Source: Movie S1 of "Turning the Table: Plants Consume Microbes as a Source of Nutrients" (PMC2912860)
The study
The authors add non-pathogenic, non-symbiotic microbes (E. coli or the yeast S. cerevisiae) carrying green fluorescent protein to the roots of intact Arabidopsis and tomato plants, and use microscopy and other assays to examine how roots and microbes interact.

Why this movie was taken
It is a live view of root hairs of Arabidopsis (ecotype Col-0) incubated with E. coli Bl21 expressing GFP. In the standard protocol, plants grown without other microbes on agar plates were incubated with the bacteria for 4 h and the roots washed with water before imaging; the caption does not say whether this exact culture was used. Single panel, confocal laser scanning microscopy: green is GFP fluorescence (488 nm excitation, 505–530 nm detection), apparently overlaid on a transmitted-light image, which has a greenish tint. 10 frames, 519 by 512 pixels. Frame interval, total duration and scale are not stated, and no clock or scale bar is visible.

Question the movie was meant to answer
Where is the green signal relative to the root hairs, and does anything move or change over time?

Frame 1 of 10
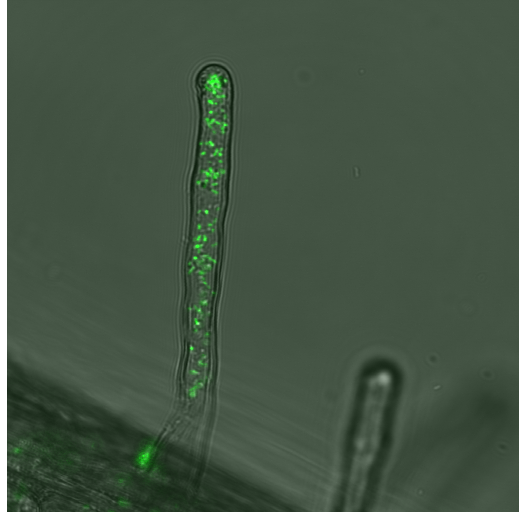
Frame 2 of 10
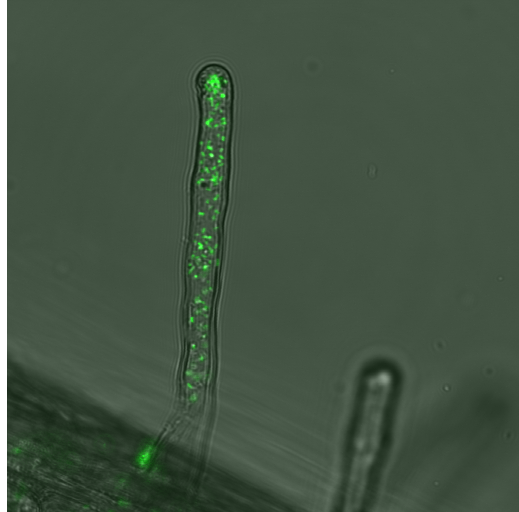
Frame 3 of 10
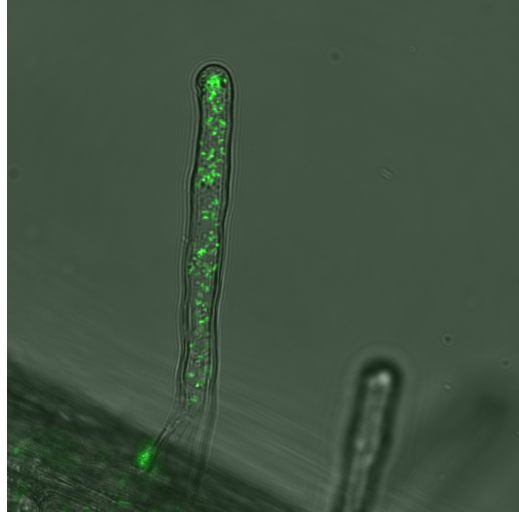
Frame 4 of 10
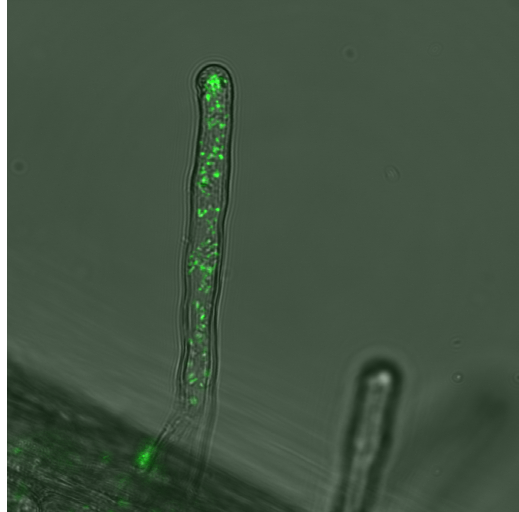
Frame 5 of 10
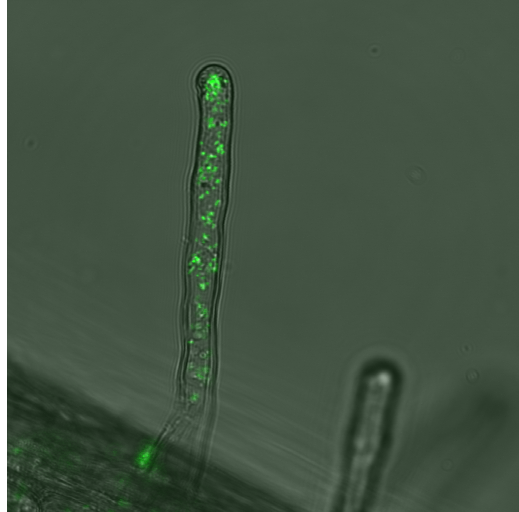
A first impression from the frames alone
A root hair holds a dense, mobile population of GFP-bright, bacterium-sized bodies inside its wall outline. The frames show many separate GFP dots and short rods between the hair's walls in every frame. Almost none lie on the outer edge, and no GFP particles are evident in the medium. The bodies reposition and turn between frames, while unlabelled medium particles drift across without a matching shift inside. E. coli is not a symbiont or pathogen of Arabidopsis, and an intact cellulose wall should exclude micrometre-sized cells. I infer that E. coli lies inside the hair and is free to move in a fluid compartment. One plane does not settle the compartment, the entry route or whether the hair is alive.

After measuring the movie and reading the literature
Glowing bacteria jostle inside a root hair
In one root hair of a plant bathed in glowing E. coli, all of the bacterium-sized glowing bodies seen near the hair lie within its wall outline and most shuffle about; the source paper already reports this, and the movie neither clearly shows nor rules out the streaming the paper cites as a sign of life.

One root hair of Arabidopsis bathed in GFP E. coli is full of small green rods. Over 10 frames, 629 of 629 detected peaks lie between its walls, none in the band outside and none in the medium. They are bacterium-sized if the hair is about 10 um wide, which is assumed. The field drifts 0.2 px or less. In the paper's Fig 1C, bacteria on a hair's surface overhang its outline; here none does. What cannot be tested: there is no z-stack, uninoculated control, membrane marker, viability dye or frame time.

The bodies are not uniformly mobile. In the mid-shaft the pattern is lost within one to a few frames, while the cluster beneath the dome keeps a correlation of 0.63 over eight. The 26% fall in GFP is shared by the base clump, so bleaching or focus is enough.

The authors cite this movie as cytoplasmic streaming, hence live cells. I found no long coherent shift in any lane, although simulated two-way streaming was recovered in at least 5 of 6 runs at each speed spread. Those simulations are cleaner than the movie. Two dark granules do not move, while particles outside drift steadily. Against my reading, the left lane has a bias of about 4 px per frame towards the base (p = 0.045, not corrected for three lanes; 7 of 9 frame pairs); the right lane leans weakly the other way (p = 0.58). That is the sign pattern of slow circulation, so I put a dead or breached hair at about 50% and streaming at about 35%.

The other movies repeat microbes within cell outlines in 4 of 4, but only S2 shows hairs, and with yeast. In hand-cut S4, the bodies in one cell change place while spots deeper in the section stay put (18% against 90% of links under 2 px), so movement within a wall outline does not by itself show an intact cell. Immunogold and SEM place E. coli in root cells, not this hair. Shoots stay healthy, which says nothing about single hairs.

The first reader's finding is therefore the paper's own headline. The nearest known work is that paper; later papers report bacteria in hairs of other plants. The inference 'E. coli inside, free in fluid' is well supported for location, likely for identity, open for compartment. What is left is a caution: this single movie neither demonstrates nor excludes streaming, and cannot show that the hair was alive when it filled.

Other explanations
Location and identity:
1) Bacteria on the outside, seen in projection: about 7%. Against: 0 of 629 peaks beyond 0.9 of the half-width; Fig 1C appearance. For: single plane.
2) Autofluorescent organelles or bleed-through: about 6%. For: no uninoculated movie. Against: rod size, same look in S3, immunogold and SEM in root cells (not hairs) in Fig 2.
3) Drift or display artefact: <2%.
State of the hair, given bacteria inside:
4) Dead or breached hair, bacteria jostling passively: about 50%. For: fixed granules, immobile tip. In hand-cut S4, bodies in one cell change place (18% of adjacent-frame links <2 px, 3-9 bodies per frame) while spots in the inner cortex/stele stay (90%), so motion within a wall outline needs no intact cell; whether that cell was cut open is not known. Against: weak left-lane drift.
5) Living hair with streaming (authors' reading): about 35%. For: weak drift of about 4 px per frame in 1 of 3 lanes, opposite sign (not significant) on the other side; real hairs circulate. Against: no lane shows a long coherent shift, though bidirectional synthetic streaming at 40 px/frame was recovered in 6 of 6 runs per lane for speed spreads up to 10 px and 5 of 6 at 20 px. Those synthetic bodies persist in focus and carry no noise, so the test is generous; streaming beyond 150 px per frame would be missed.
6) Living hair, bacteria in a still vacuole or periplasm: about 15%; not testable here.

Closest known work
Nearest: PMC2912860 (source, opened): same movie, same result; it calls the motion cytoplasmic streaming. Left as new: only the motion measurement and the caution about what it proves.
PMC6164190 (opened, passages): rhizophagy-cycle review, cites this work; microbes in hairs leave at the tip. Differs: seed-borne symbionts, wall-less forms.
PMC8150332 (opened, passages): bacteria circulate in hairs at about 10 um/s and accumulate at the tip. Similar tip accumulation; differs in directed cyclosis of protoplasts.
PMC5647395 (opened, passages): GFP endophyte 3F11 dense inside ryegrass and corn root hairs; discusses entry by micro-injury and rare (<2%) hair entry by Pseudomonas.
PMC4038436 (opened, passages): intracellular bacteria in banana with Brownian-like motion; shoot tissue.
PMC3953408 (opened, passages): circulating and reverse-fountain organelle motion in Arabidopsis hairs.
PMC12862085 (opened, passages): 2026 editorial accepting the 2010 result.

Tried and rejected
Segment cross-correlation: off-zero peaks at +/-4-5 px above shuffled 95% in 4 of 5 segments (0.181 v 0.174; 0.177 v 0.167; 0.171 v 0.148; 0.213 v 0.203), mixed sign, so short-term position memory exists but no common flow. Small 3 px implants were recovered. The first up/down asymmetry had no null and was replaced by the shuffled test. Single-body tracking was rejected: shaft links barely beat unrelated frames. The right-lane peak moved from +3 to -4 with a one-pixel change of lane edges, so its direction is unreliable. First S4 correlation boxes (0.85-0.98) were dominated by static signal, showing no motion; spot links replaced them. S2 tracks hop between crowded yeast; only the isolated tip cell (x 82 to 90) and a lone yeast (2-3 px) were clean.

